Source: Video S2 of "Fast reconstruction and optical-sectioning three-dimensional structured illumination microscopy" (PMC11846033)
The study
The authors develop software that turns raw 3DSIM images into super-resolution volumes, and compare it with existing methods, including their earlier Open-3DSIM, on simulated, fixed and live samples.

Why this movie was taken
It belongs to the live-cell test of imaging with few z layers. Live COS7 cells (African green monkey kidney) are stained with ER-Tracker Green, which labels the endoplasmic reticulum (ER), and imaged on an OMX system at 37°C. No drug treatment is mentioned. The frames are labelled "3-layer imaging": three z layers, 45 raw images per volume, one volume about every 4 s. "Open" and "FO" mark the Open-3DSIM and FO-3DSIM reconstructions; the first frame seems to show both, divided by a vertical boundary, and the last shows FO only. The blue, cyan and yellow bar probably codes the z layer (not stated). The last frame is stamped 300 sec; the first has no clock. Other segments, such as 7-layer imaging, may be included (unsure). Scale bar 4 µm.

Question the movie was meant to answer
How does the ER look in each reconstruction from three layers, and what happens to its shape and signal over time?

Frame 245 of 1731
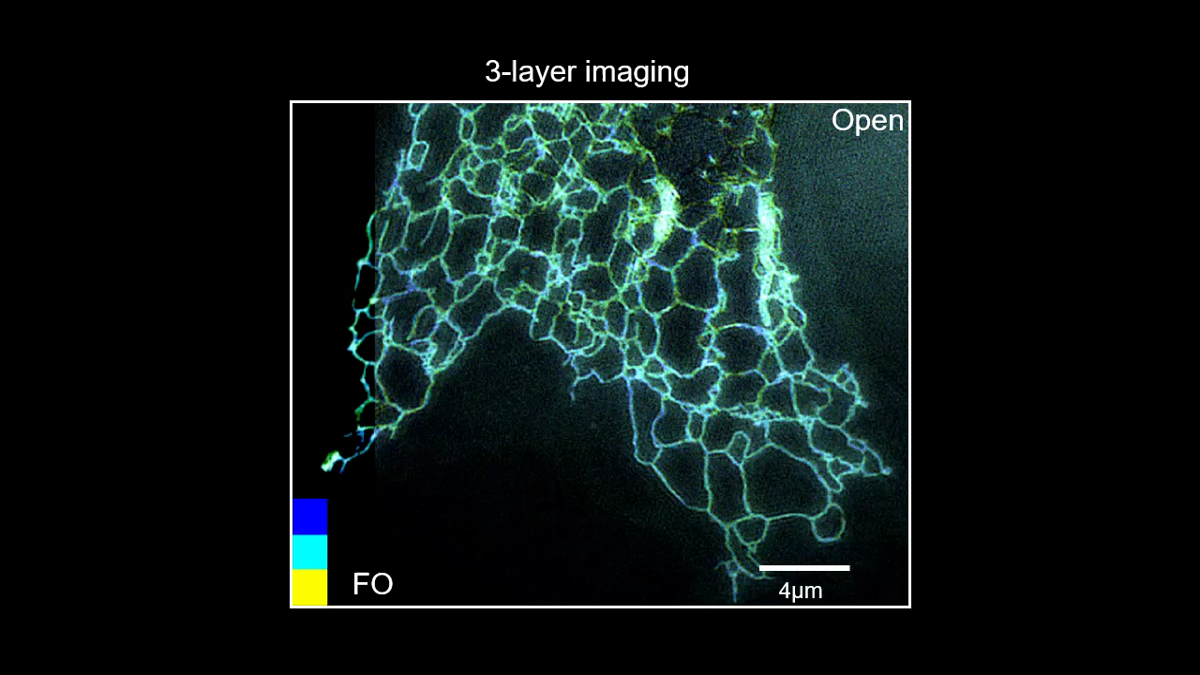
The endoplasmic reticulum (ER) at the thin edge of a COS7 cell is a single continuous membrane system whose tubules meet mostly at three-way junctions and enclose cytoplasm in polygons, here mostly about 0.5-2 µm across, with the largest over 3 µm. Other work shows that reticulons and REEPs curve the tubules, atlastin fuses them into junctions, and microtubule motors pull out new ones, so loops continually form and close. This network makes lipids, stores calcium and contacts other organelles. The recording asks whether three layers can follow that remodelling, and whether shape and ER-Tracker signal last under repeated illumination.

At the start the ER looks intact, with connected tubules and no widespread fragmentation or swelling into vesicles. It reaches into two protrusions flanking a concave margin, with wider meshes in the larger one and a few blind-ended tubules at its fringe, which could be growing or retracting. Two intensely labelled patches are probably crowded tubules or small sheets, with fine strands still visible at their edges. Beside them, a sparsely labelled area may hold another organelle or ER outside the sampled layers. Most tubules share similar depth coding, fitting a thin, flat periphery. The haze in the Open region is probably residual background, not cytoplasmic dye. Motion cannot yet be judged.

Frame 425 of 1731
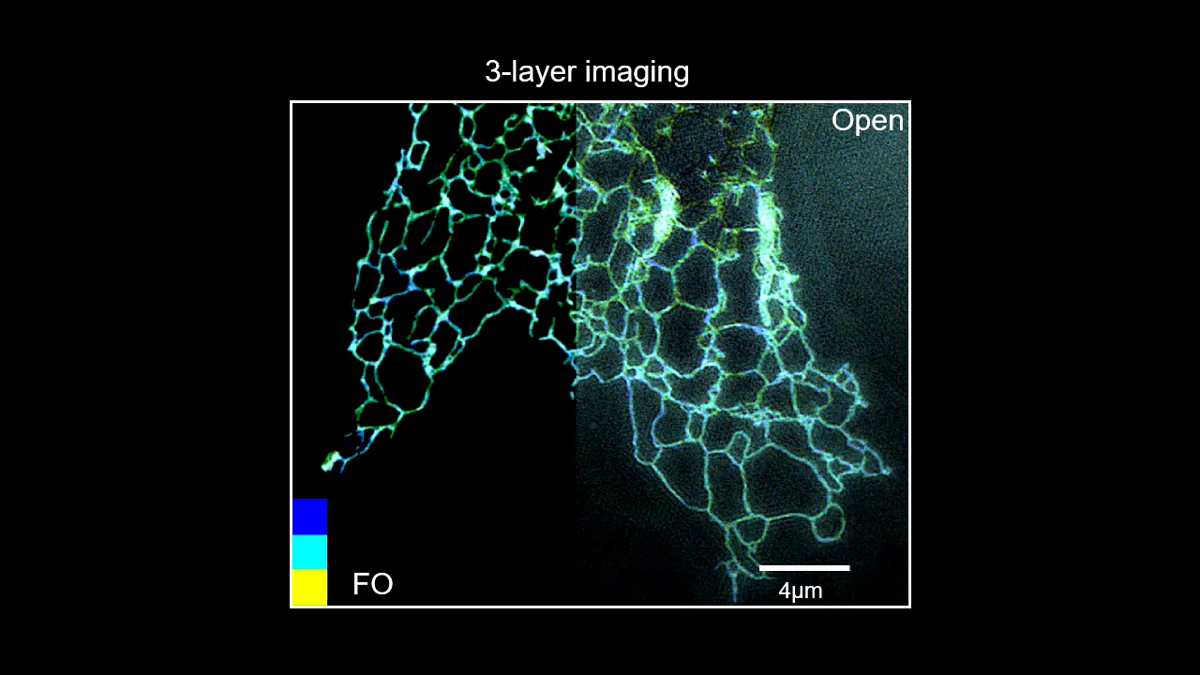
The ER shows no visible remodelling here: loops, junctions and blind-ended tubules in the larger protrusion keep their positions while the FO view sweeps across the network. In other live COS7 cells at 37°C, peripheral tubules usually shift within seconds, so this is probably one time point held on display rather than an ER that has stopped moving.

The two views therefore compare the same membranes. Most polygons and three-way junctions near the outer margin persist in FO, as does at least one blind-ended tubule within a mesh, making these the most secure features. In the crowded region above the concave margin, FO loses fine strands and leaves gaps, which should not be read as ER fragmentation. Those strands may be dim or out-of-layer tubules suppressed by FO, or partly Open artefacts. Junctions look thicker in FO, so small sheets there remain uncertain. The haze disappears, supporting residual background.

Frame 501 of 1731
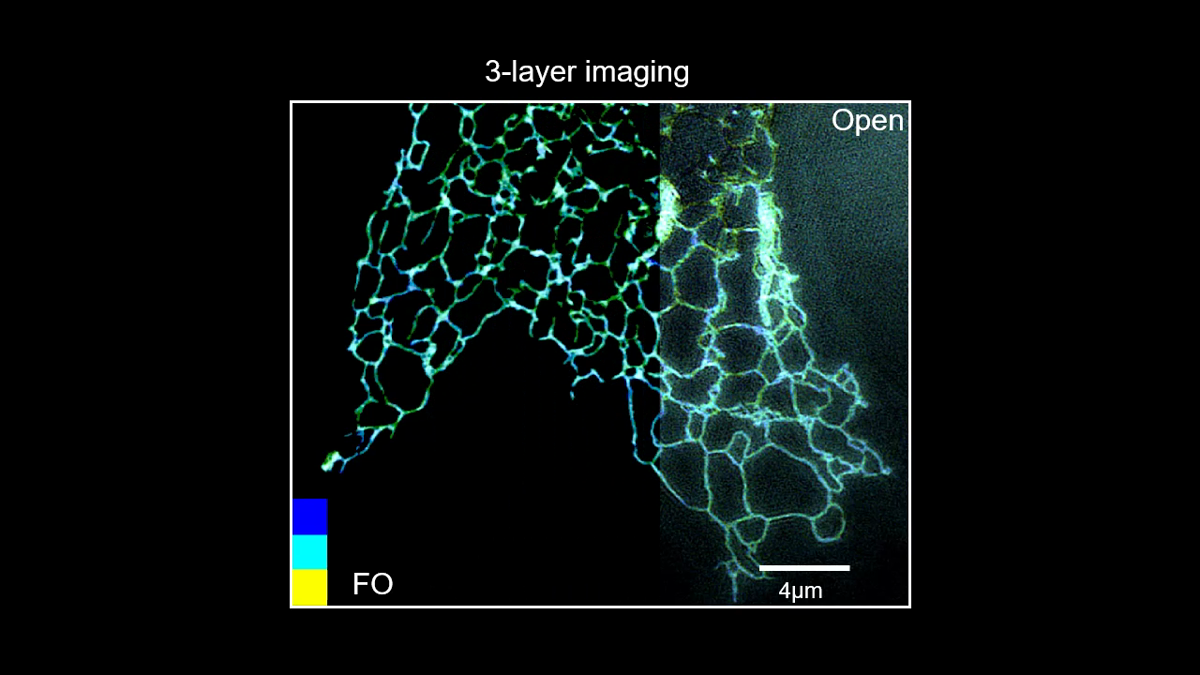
The ER again shows no remodelling: junctions and meshes keep their positions on both sides of the advancing FO view, so this still looks like one held time point and says nothing about tubule dynamics or dye fading.

The newly compared membranes link the two protrusions above the concave margin. The long, smooth tubule along the inner edge of the larger protrusion stays continuous in FO, as expected for a well-separated tubule in thin cytoplasm. Toward the crowded interior, FO turns several loops that look closed in Open into open arcs and short free ends, so these should not be counted as growing or retracting tips. Many of the lost strands lie where Open's depth coding differs from the flat fringe, modestly favouring membranes near the edge of the sampled depth, though artefacts remain possible. The inner fringe of one intensely labelled patch breaks into short pieces in FO, but its core is not yet compared, so crowded tubules versus a small sheet remains open.

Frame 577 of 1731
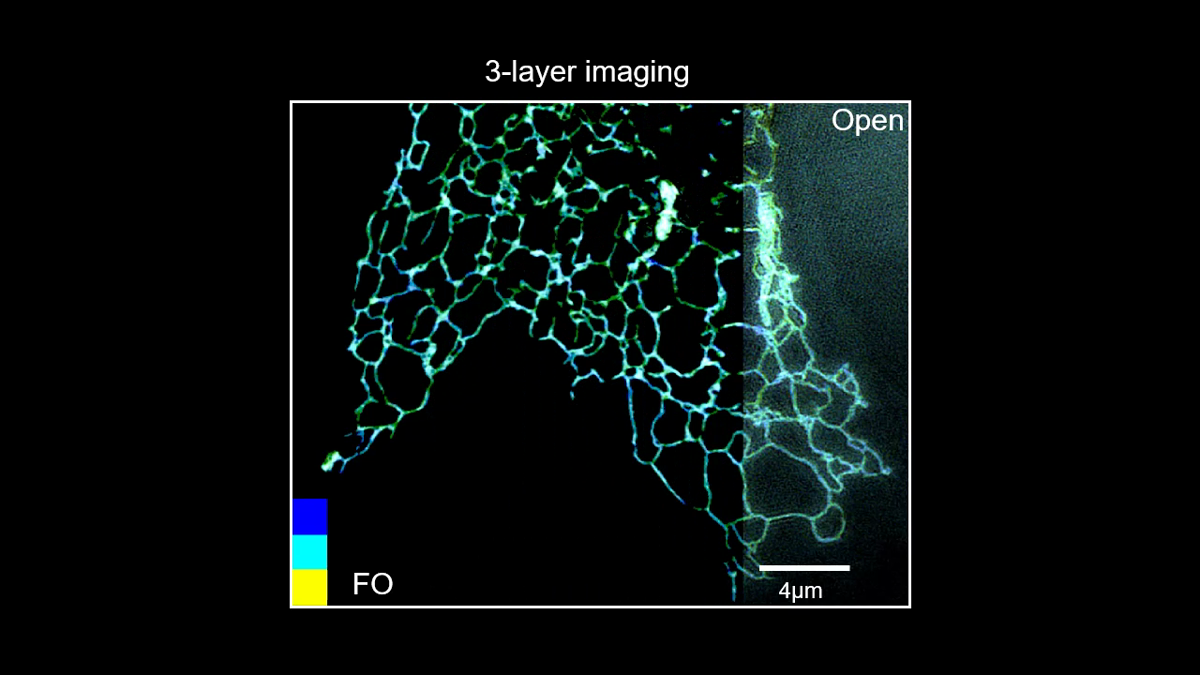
The ER still shows no remodelling: its junctions keep their positions as FO advances across the larger protrusion, consistent with one held time point.

Between the two intensely labelled patches, Open shows a dim mesh coded mostly to one end layer, whereas FO keeps only isolated fragments. This ER probably lies near the edge of the sampled depth, where the cell may be thicker; the fragments are not evidence of vesicles. Yet FO also breaks the thin, isolated tubule along the protrusion's inner edge and the blind-ended tubule at its tip, although Open codes both like the flat fringe. Depth therefore cannot explain every gap; suppression of dim signal probably contributes, and my earlier confidence in well-separated outer tubules was too broad.

The first patch's core survives in FO as a compact, lobed mass, supporting a real concentration of labelled membrane. Its interior is too intense to distinguish packed tubules from a small sheet.

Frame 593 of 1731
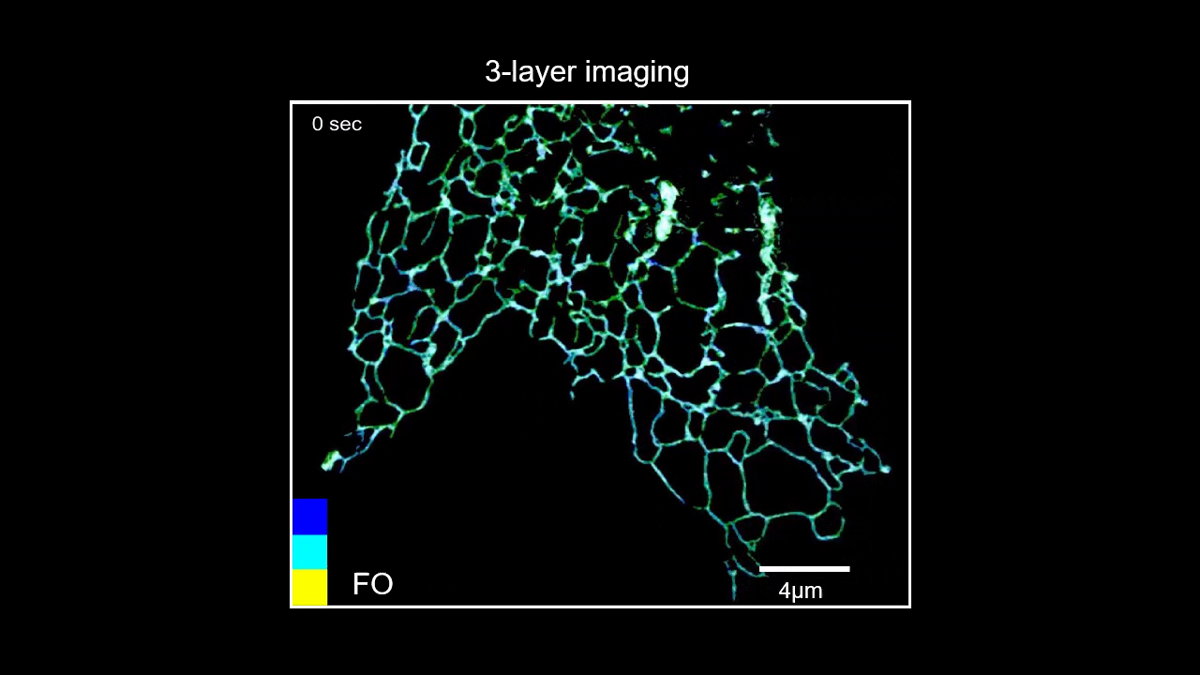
The ER still has not visibly moved: junctions on both sides of the former boundary stay in place. The clock now reads 0 sec, so the held image was probably the starting volume, and this FO view becomes the baseline for remodelling and dye loss.

The second intensely labelled patch survives in FO as an elongated column that narrows toward the protrusion tip and joins small meshes along its outer flank. In Open its lower part resolves into closely packed strands, favouring crowded tubules there, perhaps bundled along microtubules, which are not labelled. The saturated upper part could still include a sheet.

Most meshes near the outer margin persist, so that ER is well sampled. Above the patch, a loop coded toward another layer shrinks to fragments, again fitting membrane near the edge of the sampled depth. Within one fringe mesh, an arc that continues in Open stops short in FO, so that free end is not evidence of a growing tip.

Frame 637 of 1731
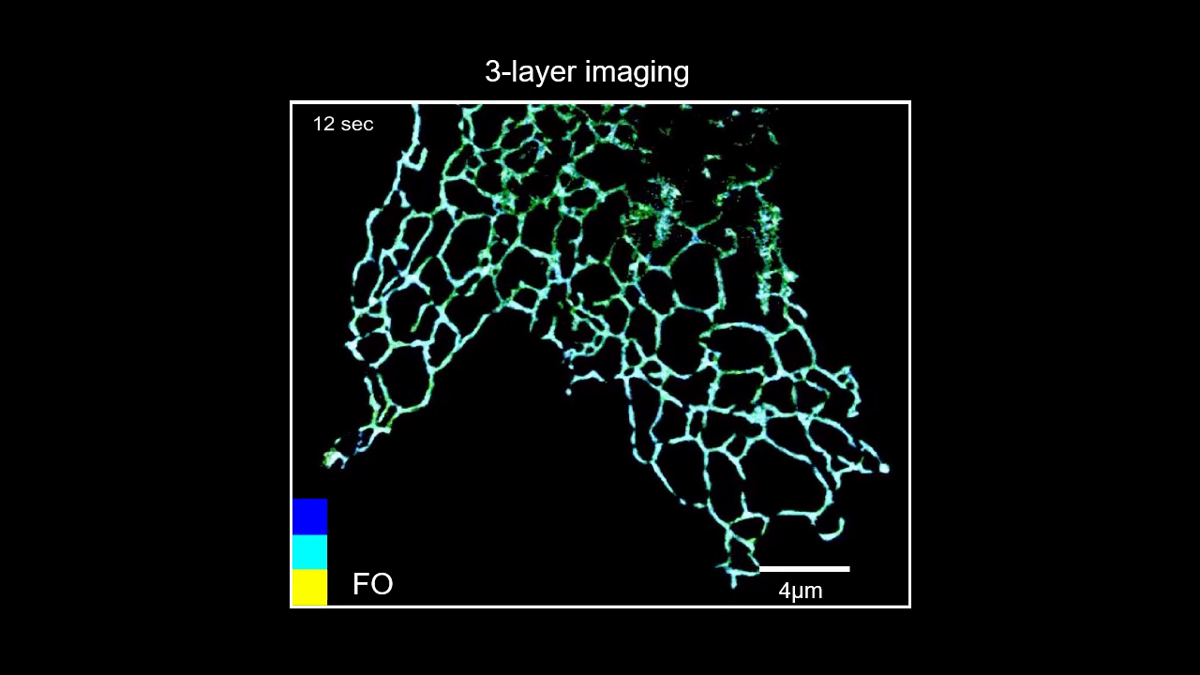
The ER is now remodelling on a scale of seconds, which supports the earlier frames being a held image. Inside a mesh of the smaller protrusion, a tubule that ends blindly at 0 s in both reconstructions reaches the opposite junction by 4 s, advancing about 1.4 µm (at least 0.3 µm/s), and stays attached, dividing the mesh. Extension followed by fusion, which motors and atlastin drive in other cells, fits best. In the neighbouring mesh another blind-ended tubule shortens from about 1.5 to 0.6 µm by 4 s and is a mere stub by 8 s, as expected of a free end that retracts.

Between 8 and 12 s the small knob-like loop in the large fringe mesh loses its far side and its link to the next junction. The remaining prongs end in gaps, so this reads as missing signal or a break, not as a loop closing. Several other fringe tubules and loops open at the same time, which argues for lost signal or motion during acquisition over independent severing. Most other polygons persist.

The first intense patch dims and both patches become speckled. Their labelled membrane may disperse, leave the sampled depth or bleach. The other tubules meanwhile look brighter and thicker, probably because display scaling follows the fading patches, so this is not yet evidence of swelling.

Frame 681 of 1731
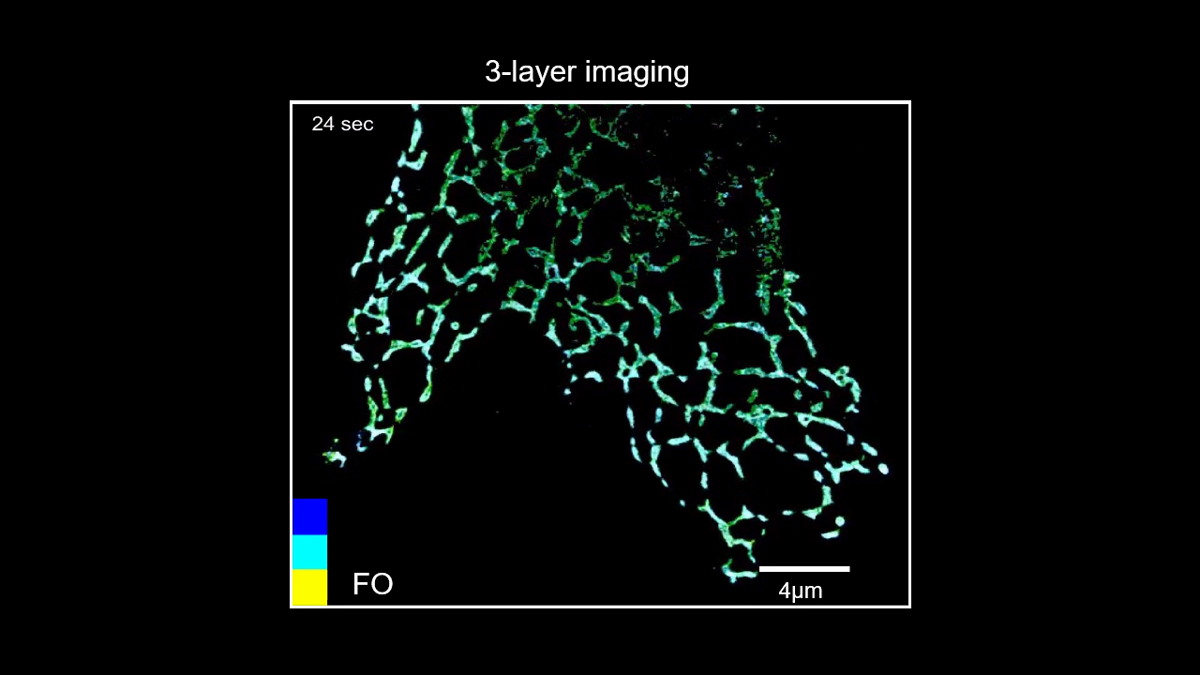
The ER at the fringe breaks up into short, thick pieces, a pattern that fits tubules beading better than simple loss of label. In the larger protrusion the network goes from 3 connected parts at 4 s to about 25 pieces at 24 s, with gaps widespread in both protrusions by 20-24 s. Most pieces hold their places along the old meshes, and many are junctions. Between 8 and 24 s the detected tubule length there falls by about 40%, but the labelled area by only about a sixth. The surviving stretches are about a quarter wider than the same stretches were, although the display is no brighter, so scaling does not explain this thickening. Label has apparently gathered into the pieces, as when membrane and lumen drain from thin spans into swellings. A reconstruction that drops the thinnest spans could exaggerate the gaps.

In the crowded interior, by contrast, labelled area falls by over a third without any widening, so there signal is mostly lost, through bleaching or a small focus change. Along the larger protrusion's inner edge, tubules become rows of short beads; the curl at its fringe leaves a round spot beside a short arc, and some wider remnants look hollow. In other cells, osmotic swelling or calcium ionophore can break the ER into vesicles (PMC6733880, PMC2668765); nothing here shows what would trigger it. With connectivity this poor, new tips and open loops cannot be read as remodelling.

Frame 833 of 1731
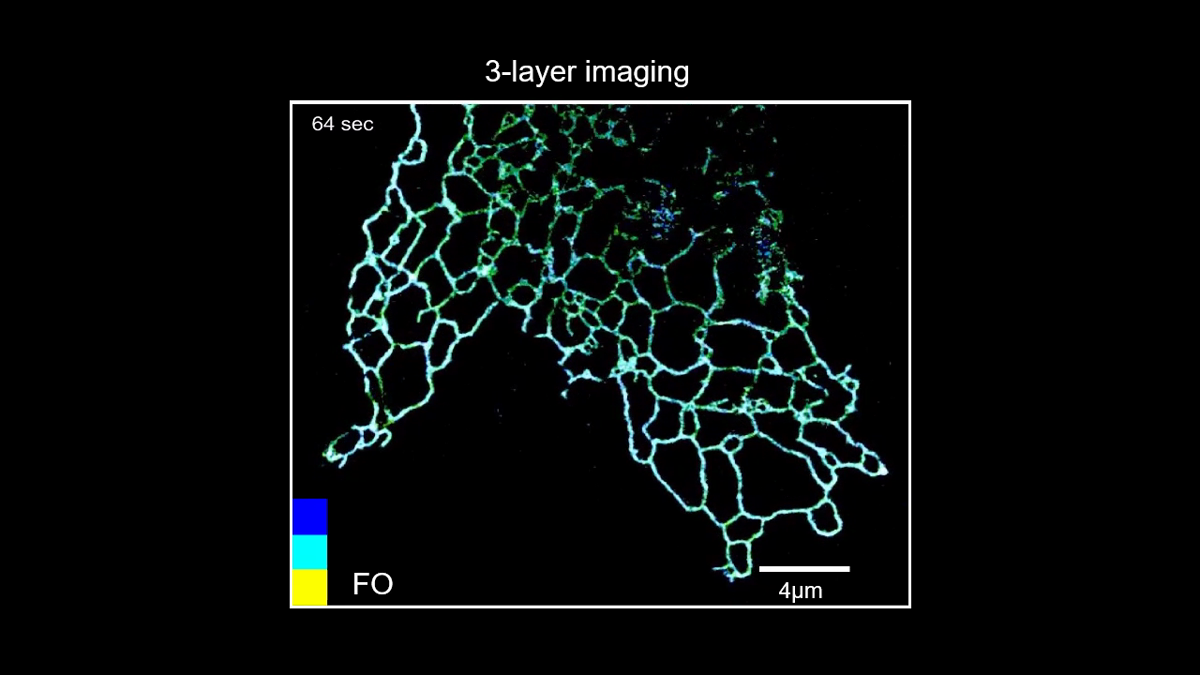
The ER regains a nearly continuous network within about 30 s, so the disconnection was reversible. Pieces change little by 28 s, begin joining by 36 s, and link most outer meshes by 44-48 s; by 56 s the larger protrusion is again in two connected parts, and finer interior loops fill in by 64 s. Tubules narrow as they join, from about 0.20 to 0.16 µm apparent width by 52 s, the same as before the breakup. The beads along the larger protrusion's inner edge become one thin tubule, the spot and arc at its fringe become a closed loop, and the knob-like loop that had lost its far side reappears as a small closed triangle.

Irreversible bleaching cannot explain this recovery. Thick pieces giving way to thin tubules along the old routes suggest transient swelling or pearling, in which membrane and lumen collect in beads and then spread back. The beads may have stayed joined by undetected necks. True fission is less likely at this speed: when neuronal ER fragments, fusion was seen 20 minutes later at the earliest (PMC2668765), whereas osmotically swollen ER in several cell lines reverts within minutes (PMC6733880). If the tubules did separate, atlastin could have refused them. A temporary focus shift remains possible, though the fringe's depth coding changes little. Both formerly intense patches stay speckled and far dimmer than at the start.

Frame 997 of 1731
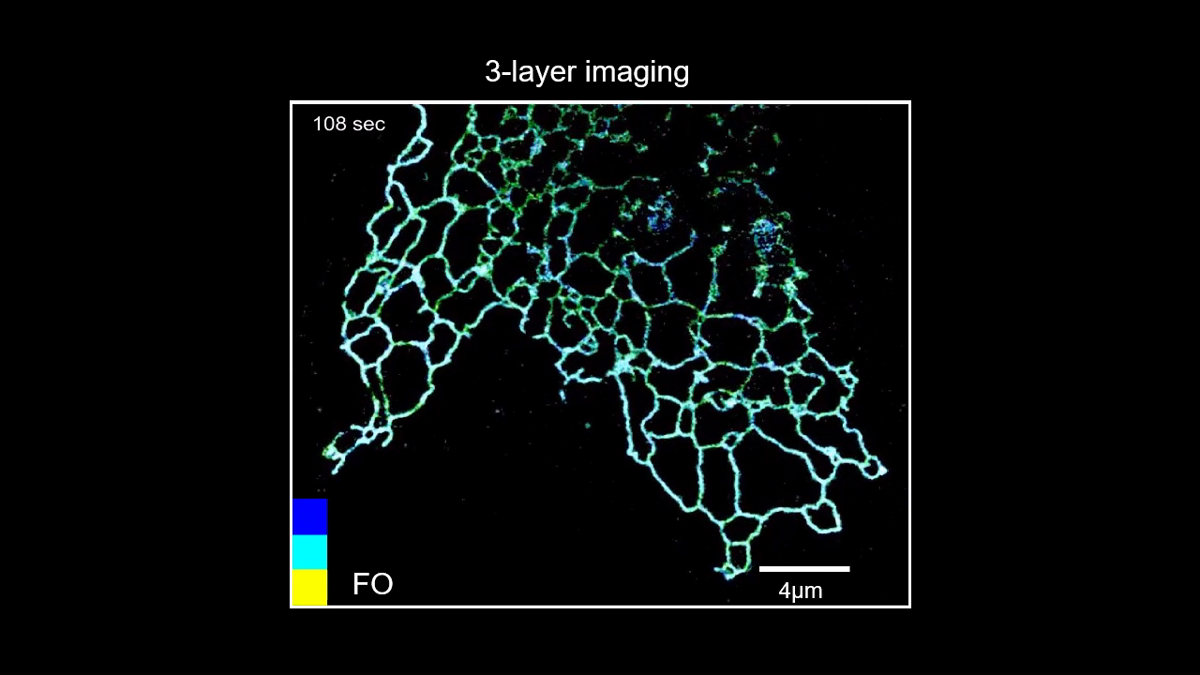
The ER now keeps its connections and makes small local adjustments, more like ordinary peripheral remodelling than a second fragmentation. In the larger protrusion, a small oval loop on an outer strand holds its size until about 84 s, then contracts from about 0.13 to 0.03 µm² by 92 s and has almost no lumen left at 108 s, leaving a thickened node. The triangular loop at the corner of the large mesh also shrinks, from about 0.24 to 0.14 µm², and the small loop at the protrusion's tip loses about a third of its area. Such changes fit membrane tension pulling tubules short and sliding three-way junctions, as described in other cells. A long cross-tubule that already carries small loops becomes kinked by 100-108 s, perhaps from slack or contact with a neighbour. In the smaller protrusion, one loop along the outer strand widens slightly and nearby meshes shift shape.

Sustained connectivity despite continued illumination further weakens bleaching as the sole cause of the earlier breakup. Both formerly intense patches become more compact, still speckled and coded toward one end layer. A faint ring of specks around one could be membrane around an organelle or a reconstruction artefact.

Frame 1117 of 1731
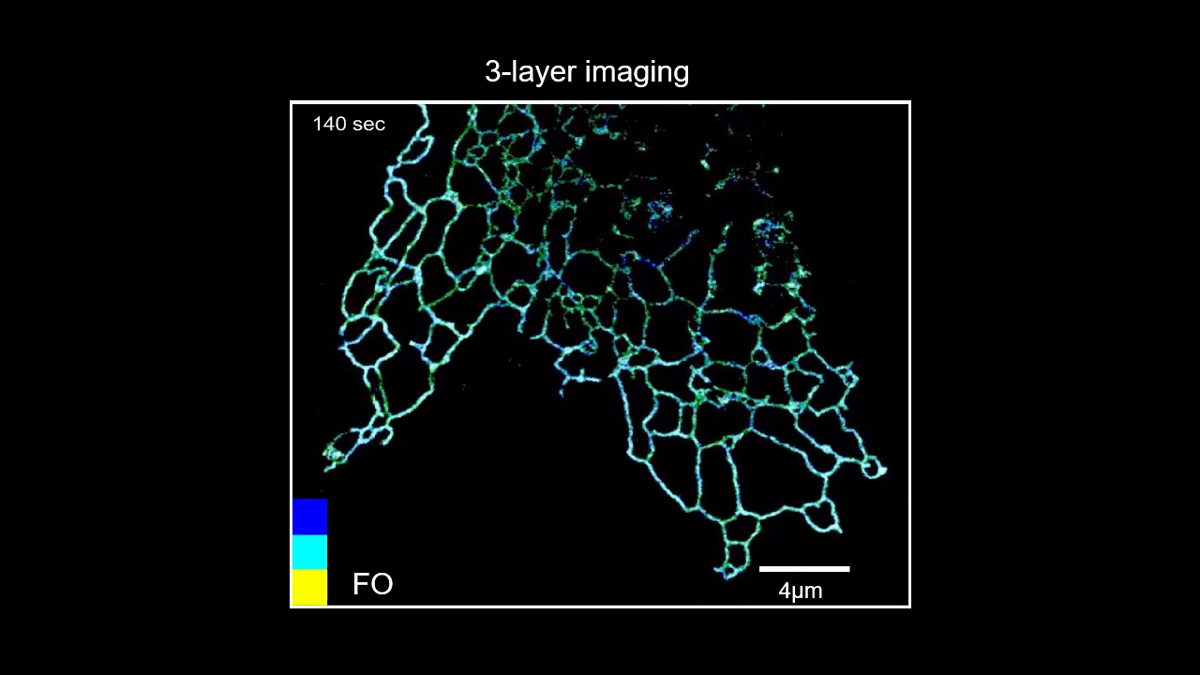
The ER keeps its overall connectivity while simplifying a few local links, as expected of ordinary remodelling. In the larger protrusion, the tiny ring left on the outer strand closes into a plain node by 112 s and stays closed, completing the contraction, probably as membrane tension pulls its short sides together. The separate triangular loop at the corner of the large mesh keeps shrinking but stays open.

In the smaller protrusion, the cross-tubule between the diamond-shaped mesh and the inner edge is no longer detected from about 132 s. It leaves a short stub on the inner-edge side, and the gap persists at 140 s. Nearby tubules stay continuous, so this is not general signal loss. Yet the link was already dim and coded toward another end layer before it vanished, and the diamond's corner draws out to a point aimed at the stub, as if still pulled. A thin or out-of-layer neck is therefore at least as likely as breakage and retraction. Nearby, a kinked tubule loses its short side stub and straightens, also fitting tension.

Above the concave margin, a straighter diagonal tubule emerges by 124 s beside a widening mesh; sliding junctions could explain both. The network looks dimmer and more granular at 140 s, but a similar dip at 112 s recovered, so lasting dye loss is unproven.

